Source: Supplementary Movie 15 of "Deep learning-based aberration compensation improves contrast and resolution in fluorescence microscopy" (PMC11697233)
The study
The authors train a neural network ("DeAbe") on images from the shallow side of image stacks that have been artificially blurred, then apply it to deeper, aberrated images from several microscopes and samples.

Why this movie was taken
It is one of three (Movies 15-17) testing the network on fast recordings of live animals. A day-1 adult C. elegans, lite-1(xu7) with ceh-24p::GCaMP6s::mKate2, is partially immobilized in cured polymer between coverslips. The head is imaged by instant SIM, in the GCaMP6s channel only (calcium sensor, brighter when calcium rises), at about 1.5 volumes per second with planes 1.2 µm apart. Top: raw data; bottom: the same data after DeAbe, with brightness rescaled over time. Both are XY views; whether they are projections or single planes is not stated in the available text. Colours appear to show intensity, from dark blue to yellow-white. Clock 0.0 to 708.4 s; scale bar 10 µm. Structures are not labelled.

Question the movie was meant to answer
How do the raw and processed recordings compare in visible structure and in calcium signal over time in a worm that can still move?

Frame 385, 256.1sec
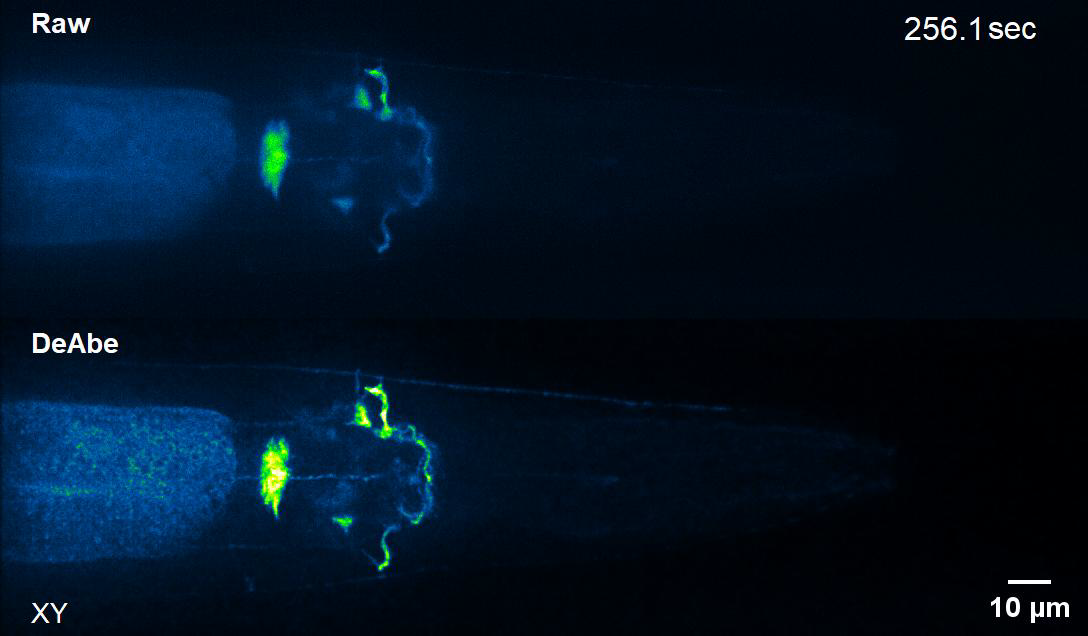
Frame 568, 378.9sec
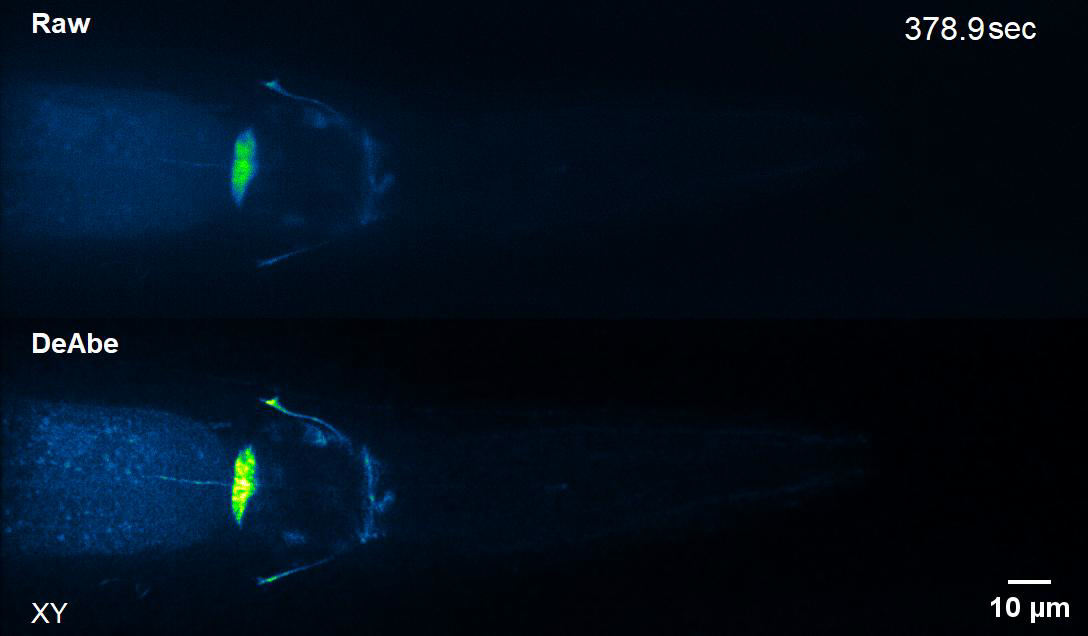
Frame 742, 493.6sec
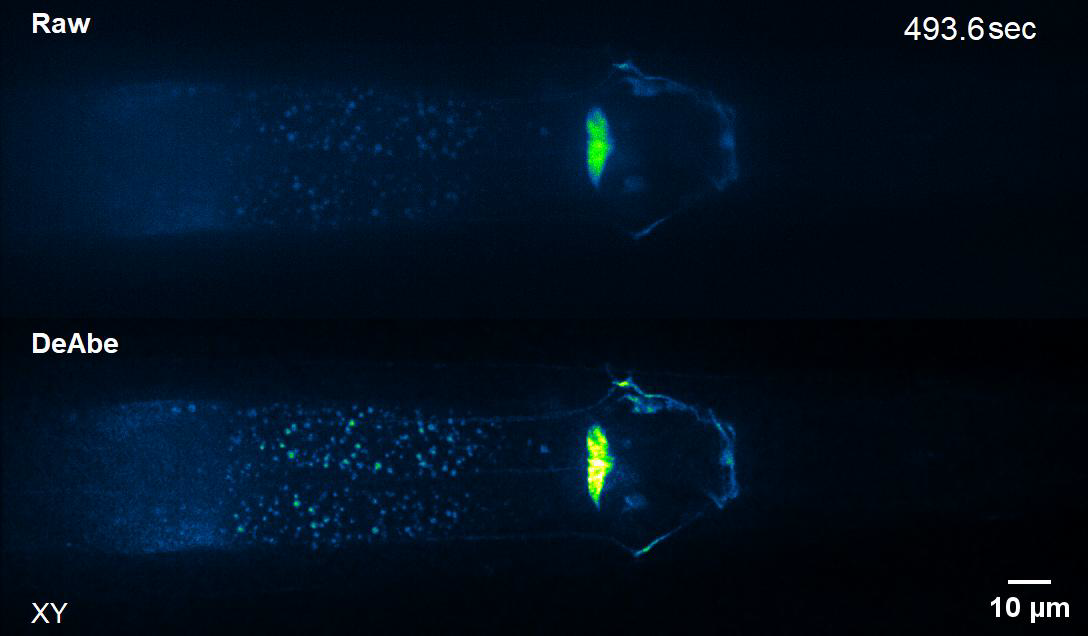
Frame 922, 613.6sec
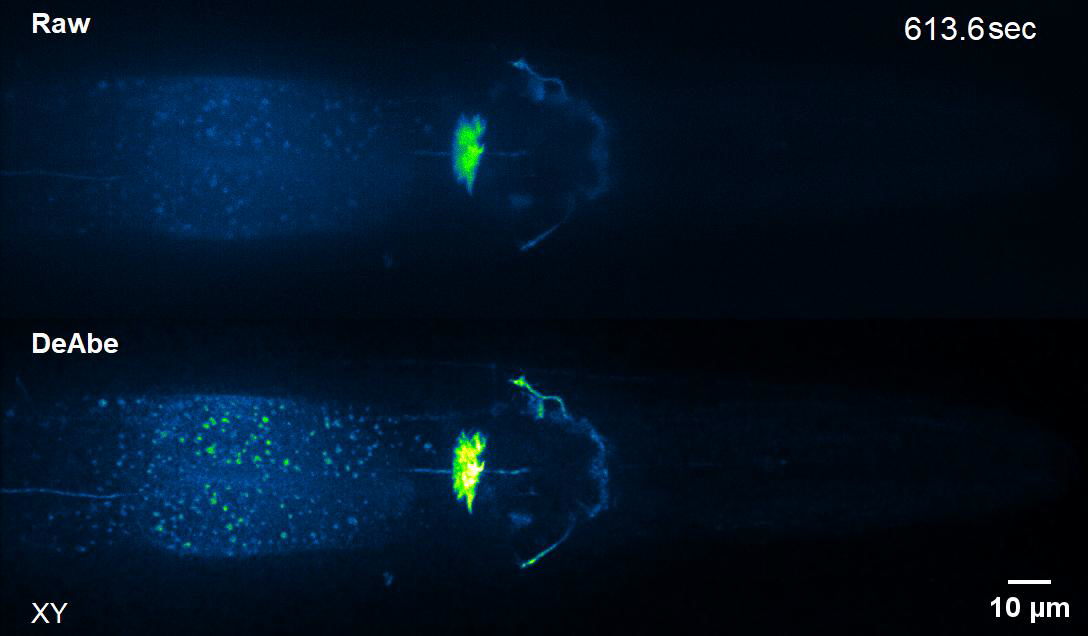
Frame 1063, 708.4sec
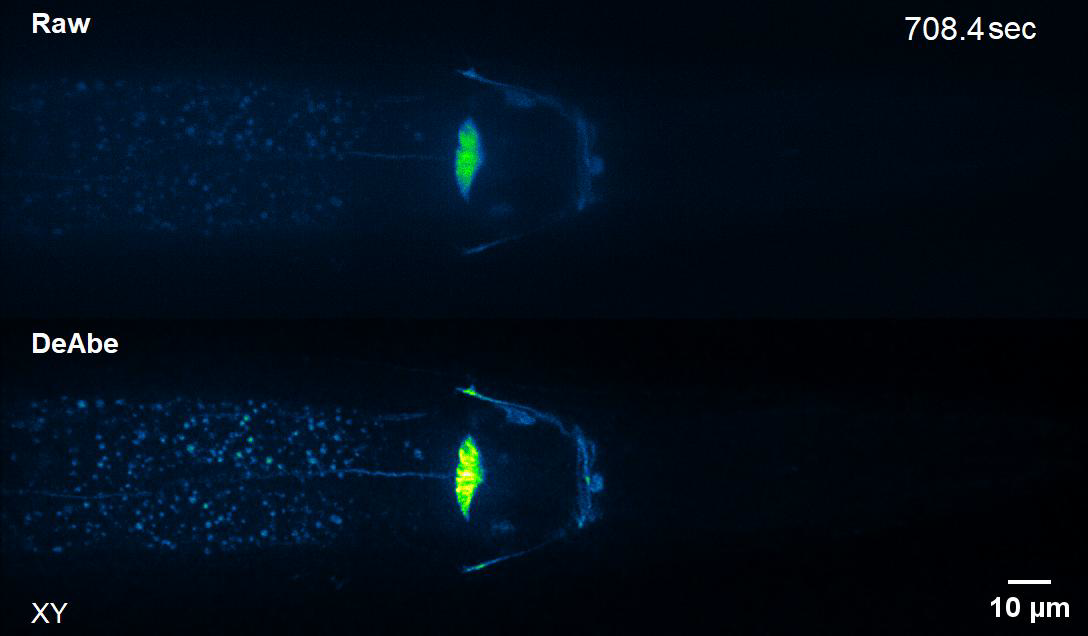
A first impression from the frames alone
2:1 conduction: front gut cells answer every second calcium wave. SEEN (earlier notes): from about 399 to 504 s, waves enter from the rear every 11-15 s. They alternately reach the spindle (402, 430, 454, 476, 499 s) and die about 60-85 µm behind it (414, 440, 460, 484, 504 s), while the pharynx is nearly still. KNOWN: gut calcium waves normally travel rear to front and pace defecation at about 45 s. INFERENCE: the front cells recover more slowly than the cells driving them, giving a heart-block-like 2:1 response. Failed waves are often weaker before they stop, so a weak drive is not excluded. The background does not mention gut signals at all.

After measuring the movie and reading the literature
Worm's front gut answers every second calcium wave
In one confined worm, ten calcium waves in a row travelled up the gut about every 11 seconds and only every second one lit the frontmost gut; slow recovery there is the likely but unproven reason.

The gut of C. elegans carries calcium waves from rear to front that pace defecation about every 45-50 s. In this head recording, made to look at nerve ring neurites, the tissue behind the bright pharyngeal spindle also flashes.

What is untested comes first: there is one animal, and no mutant or gut-specific sensor. The mechanism below is inference.

I aligned every kept raw frame to the spindle and drew a distance-time map. From 399 to 505 s, ten waves entered from the rear every 10.5-13 s. The five odd-numbered ones ran to the spindle; the five even-numbered ones died 55-90 µm behind it. Movie 17, a full-rate excerpt of the same recording, agrees for 424-494 s. Over 399-708 s, 10 of 23 forward waves reached the front and no two in succession did (P = 0.0009 for random order). That depends on scoring the slow 516 s wave as a failure, and after 505 s three pairs of successive failures break strict 2:1.

Why? The front stays lit 7-11 s at half height, the gut behind about 1-4 s. Seven of seven waves arriving within 13 s of a front firing failed; four of four arriving after more than 25 s succeeded, including a weak one; six of twelve between did. This favours slow recovery. Against it, waves at 664 and 700 s failed after 23-24 s of rest. In the reported window, wave strength further back also separates all nine measurable waves, though by a hair, and among waves arriving after 13 s strength predicts about as well as time. Recovery time adds to strength over all 23 waves (p = 0.002), an optimistic figure because alternation itself ties time to outcome. I put slow recovery at 55%, weak drive alone at 30%. Two coupled rhythms remain possible; one event at 525 s began at the front and spread backward.

The paper half shows the effect. Supplementary Fig. 40e plots two regions whose peaks run about two to one after 400 s, described only as distinct gut and nerve ring signals. The 'nerve ring' box includes front gut, and my approximate copy follows the front gut (r = 0.92), not the ring (r = 0.13). That contrast is mostly gut against gut.

Waves that stop early or run backward are known here. The nearest paper I opened, PMC9374441, cites early-stopping waves; the regular every-second-wave response is what is left as new, with the key 2005-2008 papers unread. Whole-gut imaging in several worms, with and without confinement, would settle it.

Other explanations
1. Weak drive, or alternating wave strength arising further back (30% as sole cause; likely a contributor). FOR: complete separation by strength at 106-118 um in 399-505 s; overall entry-strength AUC 0.83-0.87 against 0.88-0.89 for recovery time; the two correlate (rho 0.57); with 634 s a failure, strength adds to recovery time (p = 0.004). AGAINST: at 90-104 um the 414 s (46) and 565 s (39) waves failed while 610 s (20) succeeded. The reported window alone cannot separate this from slow recovery.
2. Two weakly coupled gut oscillators, front about 22-28 s and rear about 11 s, locked 2:1 (12%). FOR: the single front-first, backward-spreading event at 525 s; front firing every 15-27 s from the start. AGAINST: nearly all other front firings after 399 s follow a continuous wave from the rear.
3. Motion, depth, lumen content or display artefact (<3%). AGAINST: raw panel, spindle-aligned, spindle brightness unrelated to front gut (r = -0.05), sharp edges across the gut width, and the published trace shows the same peaks.
4. Imaging light, confinement or lack of food may be why the drive is so fast. Untested here; compatible with any of 1, 2 or the best explanation.

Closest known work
NEAREST OPENED: PMC9374441 cites Teramoto & Iwasaki 2006 that gut calcium waves which terminate early and do not reach the anterior disrupt aBoc and EMC; it also describes echo cycles and arrhythmia after flr-1 or acd-3/del-5 loss. Same: waves stopping before the front. LEFT AS NEW: a regular every-second-wave response of the front gut over 10 waves, with failure depending on time since the front last fired; not in the passages read.
PMC2409367 (opened): 45-50 s rhythm; cites Nehrke 2008 for opposite-direction waves, so the backward event is not new.
PMC9120479 (opened): gut calcium wave with motor steps, about 45 s cycles; no failures in the passages read.
PMC3720247 (opened): anterior-to-posterior calcium wave at death from int1, needing inx-16; not rhythmic.
PMC4935945 (listed only): Wenckebach-type block in heart models; general analogue.
PMC13675006 (listed only): INT1 cells as a distinct gut compartment.
Not read: Teramoto & Iwasaki 2006, Peters 2007, Nehrke 2008, Espelt 2005 (a guessed id was not in the collection). These could contain it.

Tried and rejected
Motion or stage drift: removed by spindle alignment, pattern remains. DeAbe rescaling: only the raw panel was used to score waves. Spindle brightness or global flicker: r = -0.05 with front gut. Nerve ring linked to front gut: r = 0.14. Testing 2:1 before 395 s: rear gut out of view. Independent repeat: Movies 16 and 17 are the same recording. Strict 2:1 to the end of the movie: rejected, three runs of two failures. Separating recovery from drive inside 399-505 s: not possible, both separate the outcomes there. Automatic interval for the 679 s wave (1.3 s): threshold error, replaced by 36 s. The backward wave at 529 s was left out of the counts.

